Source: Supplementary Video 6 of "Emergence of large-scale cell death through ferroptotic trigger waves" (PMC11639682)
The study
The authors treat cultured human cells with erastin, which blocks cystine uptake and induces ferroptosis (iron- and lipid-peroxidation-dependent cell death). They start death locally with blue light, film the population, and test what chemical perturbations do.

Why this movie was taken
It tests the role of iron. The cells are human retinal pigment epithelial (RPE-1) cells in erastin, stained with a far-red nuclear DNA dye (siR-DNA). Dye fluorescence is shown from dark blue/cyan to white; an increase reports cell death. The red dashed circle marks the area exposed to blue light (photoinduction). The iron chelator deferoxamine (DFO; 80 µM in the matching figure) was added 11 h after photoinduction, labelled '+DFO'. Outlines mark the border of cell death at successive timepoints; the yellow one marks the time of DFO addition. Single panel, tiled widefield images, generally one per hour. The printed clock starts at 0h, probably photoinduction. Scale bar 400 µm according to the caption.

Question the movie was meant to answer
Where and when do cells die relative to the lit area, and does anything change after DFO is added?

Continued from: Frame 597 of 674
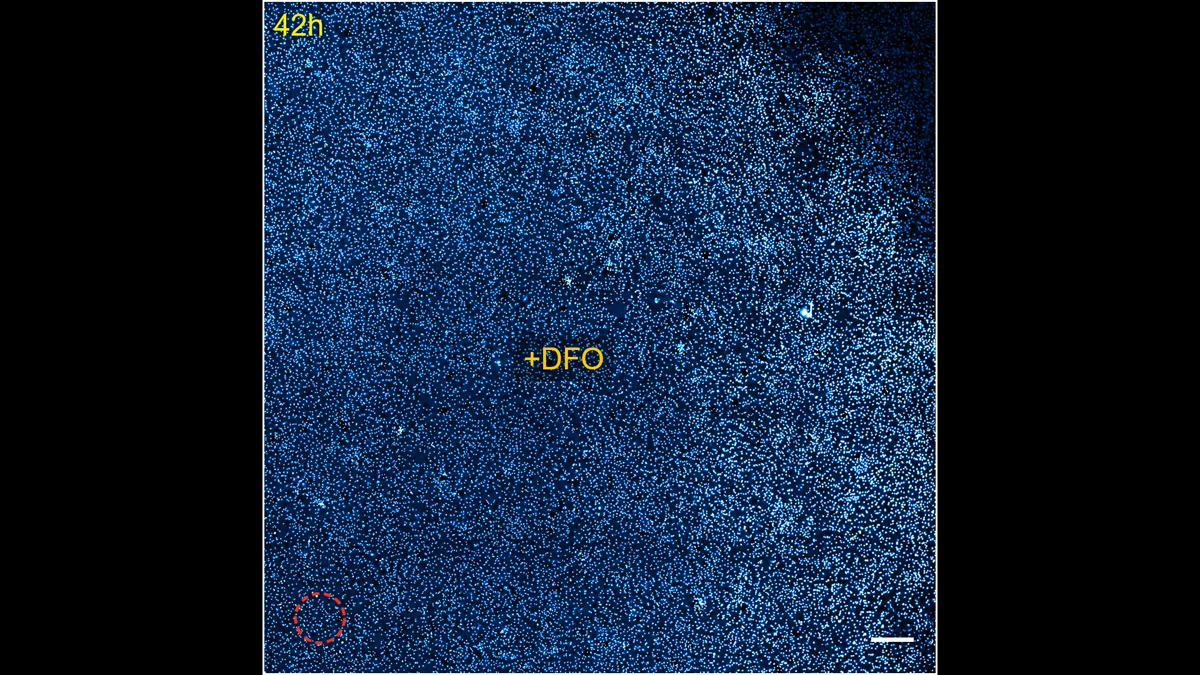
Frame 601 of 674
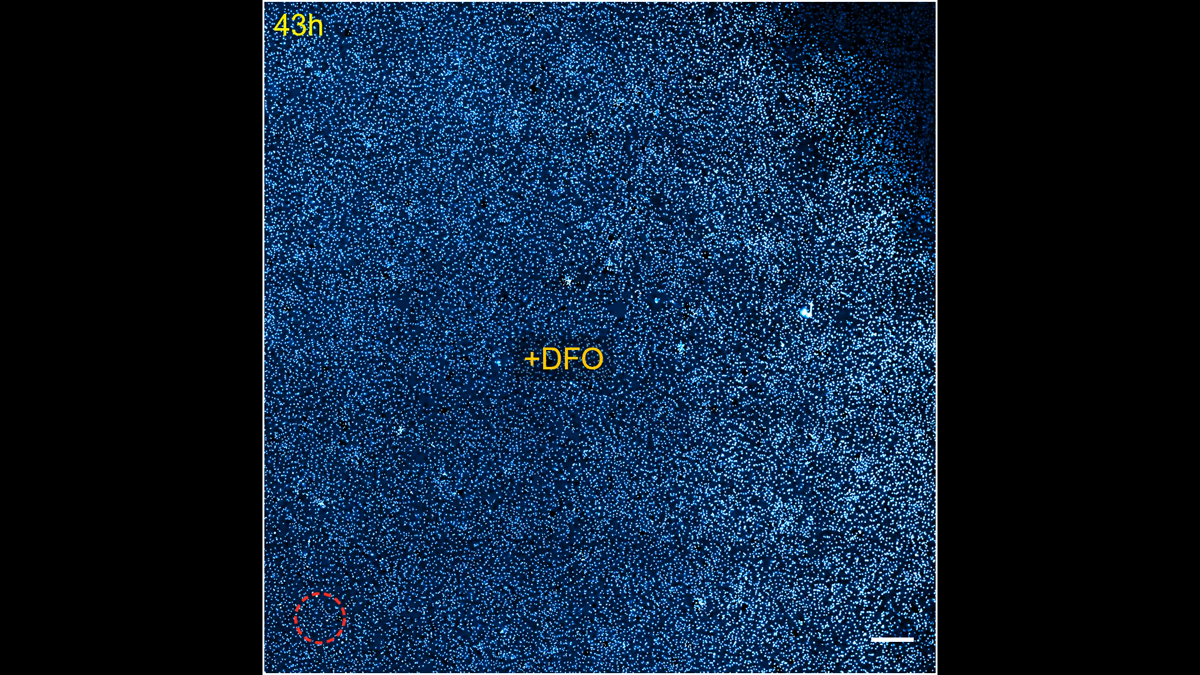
Thirty-two hours after DFO, the slowed relay shows little measurable progress over this single hour. The cells that change are mostly those already triggered: in the pocket between the diagonal and upper bright zones, and in the lagging strip near the lateral border, some intermediate nuclei gain a little more siR-DNA signal. The fully bright edge itself moves by no more than about 0.1 mm, too little to distinguish the recent slow pace from a further loss of speed.

This fits cells held close to threshold, where partial iron chelation probably lets lipid peroxides build over hours before membranes fail. Bright nuclei behind the edge keep their positions, with slight dimming in places that more likely reflects dye or DNA loss than recovery. Cells in the farthest corner remain at baseline and form no separate foci, so one quiet hour shows neither arrest of the wave nor spontaneous killing by prolonged erastin.

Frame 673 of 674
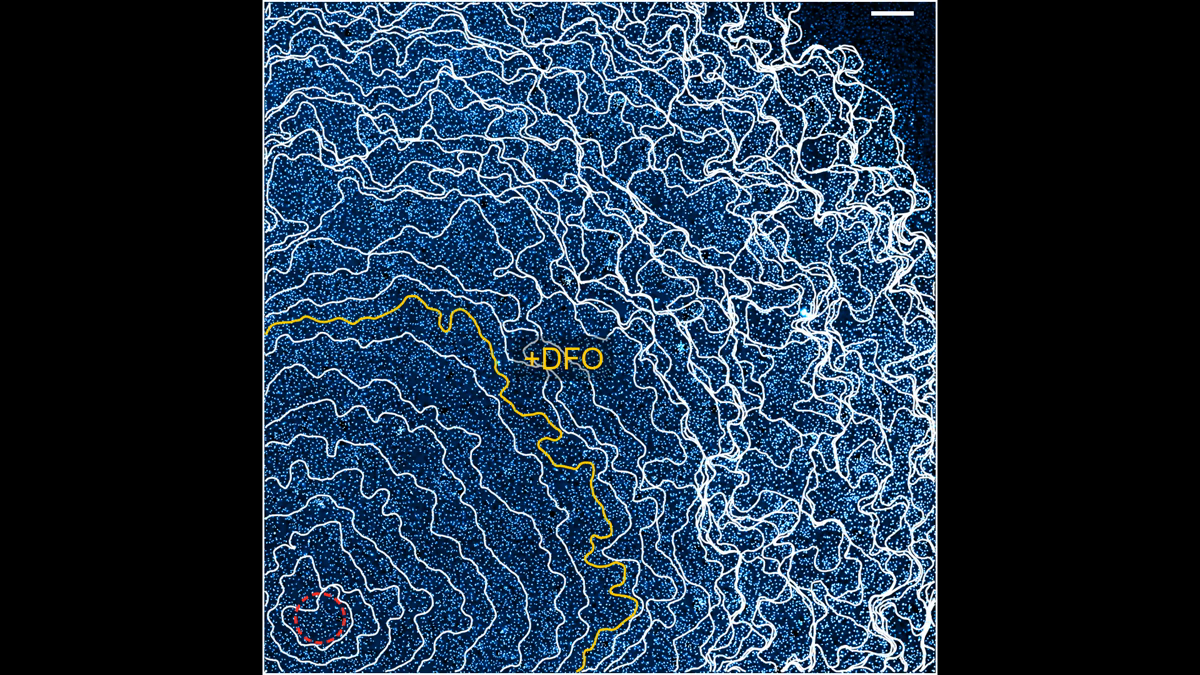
Between 43 and 46 h the slowed relay still completes deaths. Intermediate nuclei bordering the far corner become siR-DNA-bright, moving completed death outward by perhaps 0.1-0.3 mm, while cells in the corner itself remain close to baseline after at least 46 h in erastin.

The outlines summarize the iron test. Before DFO, the cells die in fairly smooth, nested, evenly spaced rings around the lit patch. Afterwards the borders crowd, tangle and bulge in bursts separated by pauses. The border of completed death stood about 2.5-2.9 mm beyond the patch at DFO. Because it left the patch only after about 3 h, it had been travelling at about 0.33 mm per hour; from 11 to 46 h it goes on to roughly 7 mm along the diagonal, averaging 0.12-0.13. The faint leading edge agrees, going from about 3.2 to 7.3 mm in the same 35 h. The wave therefore runs at about 40% of its former speed.

Iron chelation thus appears to weaken the trigger between neighbours and desynchronize it, probably by leaving cells near threshold, where local differences in iron or antioxidant reserve decide who dies first. DFO did not arrest the wave, and without a vehicle control in this movie, causation rests on other experiments.

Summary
Erastin leaves the RPE-1 sheet short of cystine, so glutathione and GPX4 protection should be failing while iron can drive lipid peroxidation. At 0 h the cells are primed but mostly alive. Blue light tips one patch, about 0.5 mm across, into death by 1 h, and unlit neighbours then die in sequence. siR-DNA first rises along a leading edge that travels at about 0.35 mm per hour; each cell becomes fully bright about 1.8 h later. By 11 h the edge is about 3.2 mm and completed death about 2.5-2.9 mm beyond the patch. The steady speed suggests that each dying cell helps renew the trigger instead of relying on diffusion from the lit cells.

After DFO at 11 h, death continues but slows progressively: the leading edge moves at about 0.27 mm per hour over the first two hours, 0.2 by 13-16 h and 0.12-0.15 after that. Each cell also needs 5-6 h to become fully bright. Completed death reaches roughly 7 mm along the diagonal by 46 h. Its border becomes ragged, with groups of cells dying early, late or in bursts. Chelation probably weakens peroxidation in each cell and therefore its trigger to neighbours, leaving a slower, noisier relay.

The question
Death starts in and just around the lit cells (frame 133), then spreads outward through unlit cells (frames 155-255). The movie shows this clearly. After DFO, the wave slows to about 40% of its earlier speed and its front turns irregular, but it does not stop (frames 295-597). Frame 673 shows this best: smooth, evenly spaced borders before the yellow outline, crowded and tangled ones after it.

The role of iron is partly answered. This is one sheet, with no vehicle control and no readout of iron or lipid peroxides. Other movies of the study help: an RPE-1 sheet without DFO keeps its leading edge at 0.33-0.37 mm per hour through 16 h, and adding FC (presumably ferric citrate) at 15 h raises the speed of completed death from about 0.28 to 0.45. Ageing of the culture or disturbance of the medium alone therefore explains the slowing poorly. Where DFO acts is open. In HeLa cells it blocked spread without sparing cells already triggered (PMC11947162), suggesting extracellular iron. Here cells already brightening when it arrived also finished more slowly, so it may act within cells too.

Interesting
1. Cells complete death out of order after DFO. At 30 h a tightly packed island is fully bright while most neighbours are intermediate, and at 32-33 h a cluster brightens ahead of cells nearer the origin, which follow within about two hours. Cells held near threshold may expose differences in iron, antioxidants or packing. The pattern is clear, the cause a guess. Map ferrous-iron probes and cell density before the front arrives.

2. A band of intermediate siR-DNA staining, about 0.7 mm wide, precedes full brightness. In a C11-BODIPY movie of the same study, nuclear dye begins to rise at the same edge as lipid peroxidation and becomes bright behind it, so the band probably marks cells that are peroxidizing but not yet ruptured. Efflux pumps can limit this dye (PMC4600740), so early energy loss could contribute. Confident of the band, less of its meaning. Combine C11-BODIPY, an impermeant DNA dye and verapamil, with and without DFO.

3. Cells in the far corner stay close to baseline, without separate foci, through 46 h in erastin. Shading is an unlikely reason, since these nuclei matched the rest of the sheet before the wave came. Susceptibility may be insufficient without a neighbour's trigger, although DFO may also protect them. Moderately sure. Another movie shows the wave crossing cell-free gaps of 35 and 118 µm but not 156 µm within 6 h, so the trigger can travel without contact over a limited range. Repeat the gaps in DFO: a weaker trigger should fail at a narrower one. Also follow unlit sheets with and without DFO.

